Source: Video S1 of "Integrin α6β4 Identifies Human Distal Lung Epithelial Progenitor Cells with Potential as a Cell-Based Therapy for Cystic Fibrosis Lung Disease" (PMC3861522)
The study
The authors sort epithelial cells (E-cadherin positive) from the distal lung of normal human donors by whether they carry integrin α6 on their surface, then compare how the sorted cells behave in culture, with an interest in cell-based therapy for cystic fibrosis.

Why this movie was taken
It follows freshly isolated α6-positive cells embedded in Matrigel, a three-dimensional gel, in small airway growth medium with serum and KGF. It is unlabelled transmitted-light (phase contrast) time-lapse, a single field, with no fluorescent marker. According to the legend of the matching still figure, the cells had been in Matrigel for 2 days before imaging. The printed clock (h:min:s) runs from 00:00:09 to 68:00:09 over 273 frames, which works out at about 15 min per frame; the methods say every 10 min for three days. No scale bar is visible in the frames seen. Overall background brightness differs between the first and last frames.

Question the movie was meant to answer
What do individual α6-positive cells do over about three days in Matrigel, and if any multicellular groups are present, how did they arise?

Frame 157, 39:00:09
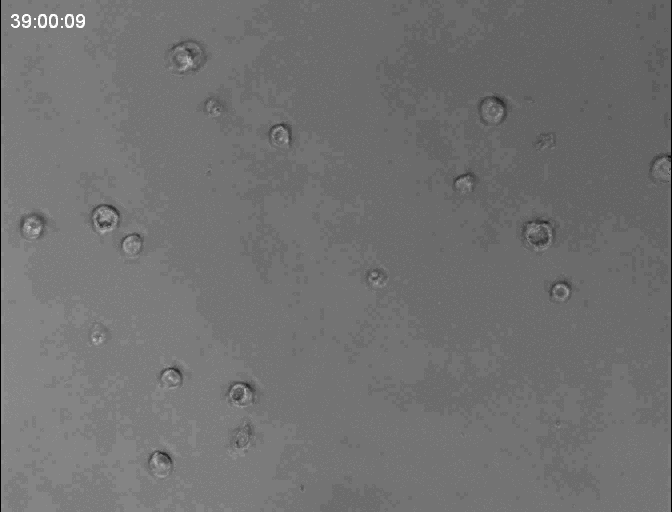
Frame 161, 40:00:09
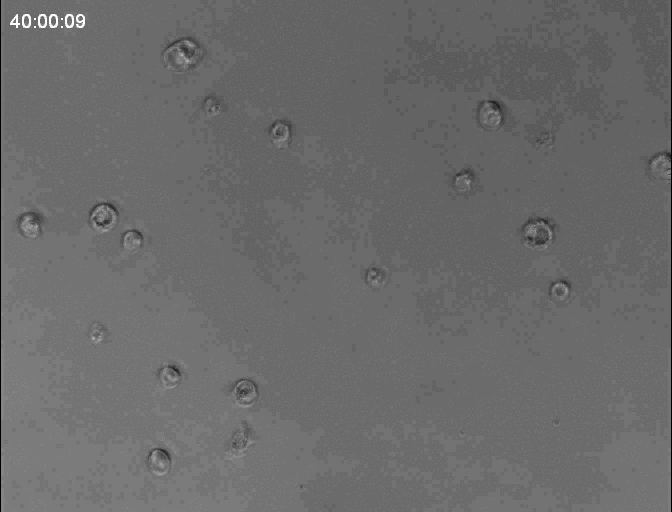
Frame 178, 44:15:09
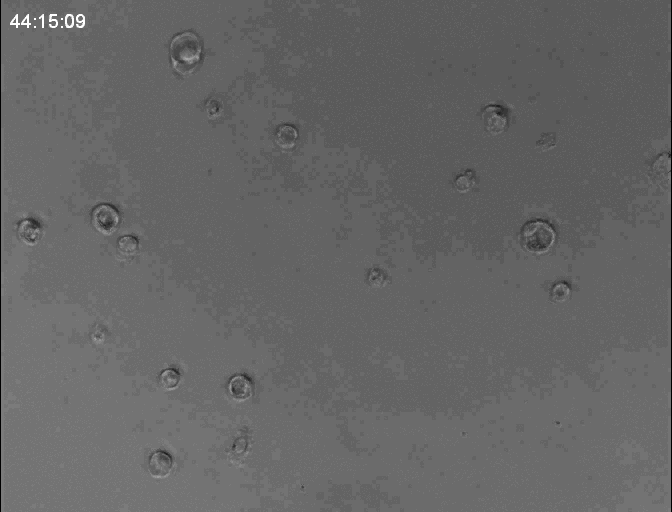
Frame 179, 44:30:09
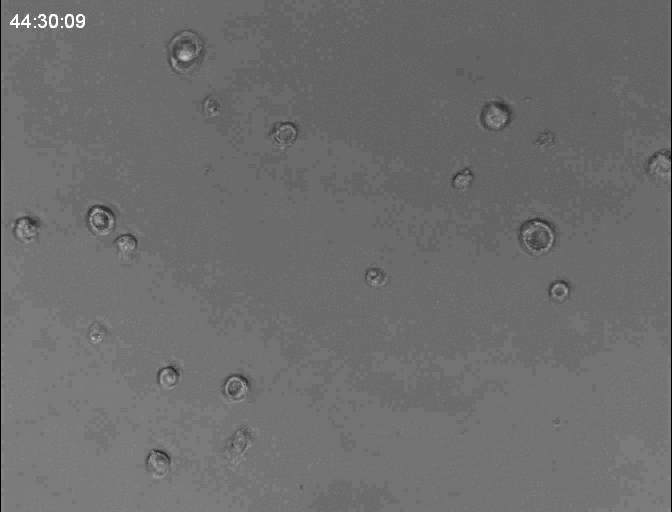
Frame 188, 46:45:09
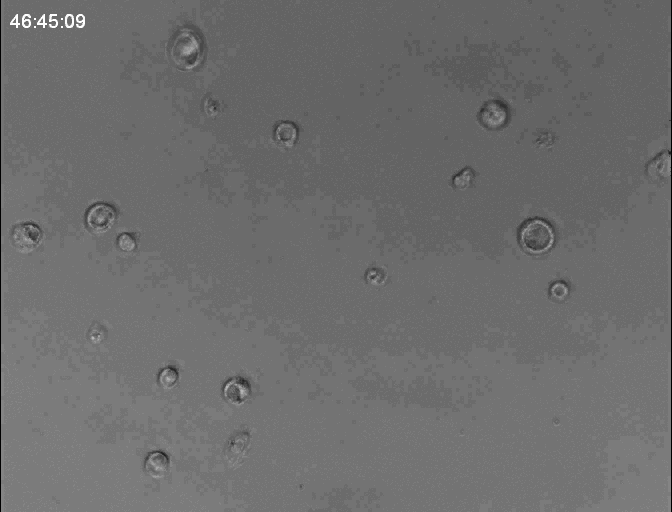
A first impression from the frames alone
Separate bodies converge on the same one-cavity-plus-cap layout, hours apart. The upper-central body (ring from about 40 h), the far-left body (about 50 h) and the cell above the bottom one (about 66-68 h) each end with one clear sphere, a thin rim and a lens- or crescent-shaped cap. The repeated geometry at different times suggests a cell-intrinsic programme, not a medium-wide osmotic event. Inference: it could be a polarised lumen formed at the one- or two-cell stage, or a signet-ring-like vacuolated cell. The cap would hold the nucleus or nuclei.

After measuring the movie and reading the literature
One lung cell colony becomes a capped sphere
Six of ten tracked bodies grown from human lung cells enlarged into clear-looking spheres, but only one of the six kept the reported layout of a single clear sphere with a one-sided cap; a second partly matched and a third showed it in only the last two frames.

Alpha6-positive cells from human distal lung were filmed in Matrigel from about day 2 to day 5. The first reader saw three bodies end as a clear sphere with a rim and a cap, hours apart, and inferred a cell-intrinsic programme. What cannot be tested here comes first: without nuclei, membranes, apical markers or optical sections, neither a lumen nor cell number is shown; and the timing claim within the trio failed a robustness test.

I tracked ten bodies and inspected aligned enlargements. Six became enlarged clear-looking spheres. Only one of the six keeps the reported layout. The far-left body is bilobed at 29-35 h, rounds up, opens a smooth sphere at about 49 h and holds one granular cap until 68 h; its angle-time map shows a continuous, slowly turning band. The upper-central body is a mottled ball until about 47 h, then a nearly concentric ring with an unsteady crescent. The body above the bottom one has two compartments divided by a scalloped septum and reaches the layout only in the last two frames. The remaining three differ. Angular asymmetry in the trio is not stronger than in bodies without a cavity, so the cap rests on its shape and persistence in one body.

Swelling starts are not all simultaneous. The right-hand large body accelerates at about 36.5 h, before far-left (45.5 h) and upper-central (47 h). Those two cannot be separated, and the later start of the third depends on data after a brightness step that inflates apparent size by up to 11%. Two comparison bodies stay near constant while two grow modestly. A uniform osmotic shock is unlikely, but an intrinsic programme is not demonstrated.

The best reading, an inference, is ordinary early cyst formation: a lumen opening among a few daughters and expanding unevenly. Bilobed and septate stages favour this over a signet-ring vacuole, which remains possible, as does a swollen clear cell. Against it, the authors call their colonies solid and show a nucleus-filled one-week section.

The authors use the film for clonal origin; their still arrows the upper-central ring without comment. Early lumens in human airway organoids and fusion to a single lumen are known. What is left is one good example, plus two weaker ones, of early clear-looking colonies that sit awkwardly with 'solid masses'. Confocal nuclear and apical staining at days 4-5 would decide it.

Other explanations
1. Intracellular vacuole or signet-ring-like cell, about 20%. For: thin rim and sharp chord in far-left. Against: earlier bilobed stage; septum and notch in above-bottom. Not excluded without nuclei.
2. A large optically clear or swollen cell beside granular cells, no lumen, about 15%. For: transmitted light cannot tell clear cytoplasm from fluid; paper reports solid colonies. Against: growth for about 19 h without collapse in far-left.
3. Shared layout is mainly viewing angle, focus or shading on differently built spheres, about 12%. For: two-frame case, unsteady crescent, asymmetry amplitude not above that of bodies without a cavity. Against: far-left cap is continuous for about 19 h, across the brightness step.
4. Medium-wide osmotic or handling event, about 3%. For: several comparison bodies also enlarged somewhat (x1.30, x1.44). Against: sm560 x1.00 and sm170 x1.14 over the same interval, and right-hand large swells about 9-10 h before far-left and upper-central. A local effect or unequal sensitivity is not excluded.

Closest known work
Nearest: PMC7349680 (opened in passages): human nasal organoids, lumens visible from day 3 and in most samples by day 7, thick and thin walls. Same: human airway epithelium, early cavity, uneven wall. Differs: upper airway; no tracking of single bodies or onset found in the passages read.
PMC12238380 (opened in passages): MDCK, pancreatic, epiblast; lumens nucleate and fuse to one. Same: single final cavity. Differs: cell type, markers; no cap found in the passages read.
PMC4822036 (opened in passages): MDCK apical site set at two cells; intracellular vacuoles as abnormal outcome.
PMC11269295 (opened in passages): pancreatic tumour organoids, clear lumens by fluid intake starting at different times.
PMC4813333 (opened in passages): mouse tracheospheres, prominent lumens at day 9.
PMC11609601 (abstract only): two-cell polarity reorientation.
PMC3861522 (source, opened).
Left as new: one sustained example of a capped, clear-looking sphere in human distal-lung alpha6-positive culture, at about day 4-5.

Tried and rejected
First crops misplaced by the contact-sheet offset, redone with tracked centres. Smooth-disc cavity metric failed its positive control. Angular asymmetry amplitude does not separate caps from bodies without a cavity; only the far-left band is informative. The first hinge fit seemed to put above-bottom later (56.0 h, 52.2-58.5); excluding data after the brightness step removes that, so the claim was withdrawn. 'Flat neighbours' was narrowed to two of four. Repeated frames, jitter and brightness steps checked. Ten literature searches found no report of this layout in early distal-lung culture; a limited search.

